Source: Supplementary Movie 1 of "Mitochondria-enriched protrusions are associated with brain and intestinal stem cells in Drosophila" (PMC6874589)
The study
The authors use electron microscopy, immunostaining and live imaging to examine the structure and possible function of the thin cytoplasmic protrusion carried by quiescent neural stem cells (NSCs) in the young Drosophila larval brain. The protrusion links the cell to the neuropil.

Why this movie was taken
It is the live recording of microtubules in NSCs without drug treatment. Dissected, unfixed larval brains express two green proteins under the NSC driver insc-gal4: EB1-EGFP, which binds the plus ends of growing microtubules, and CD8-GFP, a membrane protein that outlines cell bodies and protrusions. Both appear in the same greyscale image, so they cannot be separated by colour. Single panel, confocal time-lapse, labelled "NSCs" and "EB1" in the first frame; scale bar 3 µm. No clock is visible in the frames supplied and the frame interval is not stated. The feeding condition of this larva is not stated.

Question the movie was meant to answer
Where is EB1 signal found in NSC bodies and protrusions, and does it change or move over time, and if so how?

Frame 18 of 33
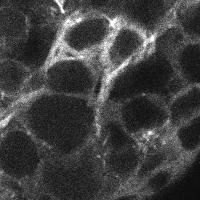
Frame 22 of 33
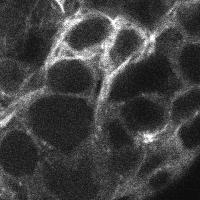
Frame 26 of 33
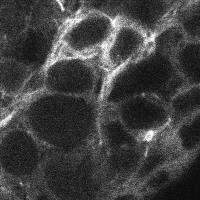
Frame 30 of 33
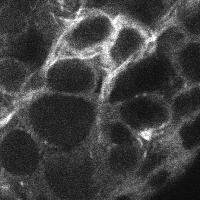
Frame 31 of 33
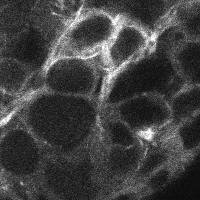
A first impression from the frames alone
Bright tip advances outward along the probable protrusion, pauses, then breaks up. Seen: a spot at the filament end is present in frames 19-20, dims and splits in 21-22, and is bright at the tip by 23-24. It lies farther out in 25-26, by about 1.2 µm in total, with a thin line behind it. It then stalls and is gone by frame 30. Known: EB1 caps growing plus ends and is lost when growth stops, and other work reports mainly plus-end-out microtubules in this protrusion. Inference: one long-lived plus end grew distally, paused and lost its cap. The pause with label retained (27-28) before loss is worth a look, because it could be a growing end reaching a barrier or the end of the process. A membrane carrier or a fibre tilting through focus could look the same.

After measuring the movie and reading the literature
Slow outward microtubule tip, already in the paper
In one fibre, probably a stem-cell process, a bright spot steps about 1.1 micrometres outward, rests and vanishes once, but the paper already plots this slow advance-and-pause behaviour for the very same fibre, and this movie cannot prove that it was one growing microtubule end or that it met a barrier.

What could not be tested comes first. EB1 and membrane share one colour, there is one focal plane, and no membrane-only or depolymerised control exists. The identity and continuity of the spot are therefore inferred, from one excursion in one filament of one movie.

Seen: on a filament running down from a bright curved bundle, in what the authors treat as a neural stem cell protrusion, a bright spot sits at y=131 px in frame 19, 139 in 23-24 and 143 in 25-28, then is gone by 29-30. That is 1.13 µm outward. Neighbouring cells move about a pixel at most, so drift is not the cause. The first reader's description is accurate.

Time stamps on Fig. 4c match frames 1, 15, 22 and 29, giving 8 s per frame. The advance is 0.023 µm/s, within the paper's faster EB1 speed in NSCs.

Is it one plus end? Evidence is mixed. The ordering beats shuffled frames (p about 0.004) but only p 0.017-0.05 with blocks kept together. Puncta here recur in the next frame in 10 of 39 cases; a simulated slow spot gives 0.36 and shuffled frames 0.06, so slow signal is plausible and low persistence is no argument against it. Against a single end, the spot loses more than half its contrast and splits in 21-22, and no steady outward flow appears at longer lags. A tilting fibre also remains possible: the upper shaft dims as the spot goes out (rho -0.64, p 0.045 in 19-28), though not significantly so over the whole movie. A second process showed no comparable run.

The possibly new part, stalling at a barrier or process end, is weak. In 27-28 a thin line extends about 2 µm past the stalled spot, so it is not at the visible end, and its loss could be loss of EB1 or of focus.

The source paper already reports the phenomenon: slow growth alternating with backward movement, citing this movie; Fig. 4a boxes this filament and Fig. 4b kymographs it with pauses. By eye its panels are frames 1-13, so this later excursion is not displayed. Figs 3 and 6 and Supplementary Fig. 3 do not show it. A review describing mainly plus-end-out microtubules here fits outward growth. This is a correctly seen further example of the paper's own result, and it scores low.

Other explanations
1. Several comets sampled every 8 s and linked by eye (about 30%; still EB1). For: gap and split in 21-23; comet studies elsewhere image at 1-2 s, and the paper's own control-NB panels are 4 s apart. Against: ordered positions (block-shuffle p 0.017-0.05). Puncta persistence does not decide it: 0.26 observed, 0.36 simulated slow spot, 0.06 shuffled.

2. A fibre or process tilting through one focal plane (about 20%). For: shaft at y 105-120 dims from about 103 to 90 at frame 23 as the spot reappears farther out, rho -0.64, p 0.045 within 19-28. Against: over the whole movie the correlation is weak (rho -0.25, p 0.17); bundle brightness changes little (134-145); compact spot brighter than the line.

3. CD8-GFP membrane carrier or varicosity (about 5-10%). Same colour, no membrane-only control; but the spot sits at the end of a line.

4. Tissue drift (below 2%): excluded by local registration.

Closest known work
PMC6874589 (source, opened) is the nearest: same movie, same filament, same kind of motion and speed, with pauses. Left as new: only that a further excursion occurs in frames 19-28, outside the plotted 1-13.

PMC10913722 (review, opened): microtubules in the quiescent NSC protrusion are mainly plus-end-out and acentrosomal and need Msps; supports an outward plus end, disagrees with the source's centrosomal nucleation. Its cited primary paper (ref 49) was not found and not read.

PMC8284659 (opened at passages): comets in Drosophila axons and other neurons at 1-2 s intervals; different cells, no NSC protrusion.

No paper found on EB1 stalling at a barrier in NSC protrusions (searches 10, 11, 16-19, 28-30).

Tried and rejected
Drift (whole-field and local registration): rejected. Intensity, saturation, repeated-frame checks: clean apart from black frames 32-33. Profile cross-correlation for steady outward flow: lag 1 peaks at 0-1 px, lags 2-3 inside the shuffle null. Puncta persistence as evidence against one slow end: withdrawn after a positive control showed that a simulated single slow spot scores nearly as low (0.36 against 0.26). Second process as a repeat: no comparable run. Six-frame windows with net movement of 11 px or more: 4 outward (start 17, 18, 19, 22) and 2 inward (start 23, 25), all overlapping this one event or its disappearance, so they are not independent. Threshold-based filament end: noisy but agrees (136 to 147). Direct pixel match to Fig. 4b: not possible, done by eye.

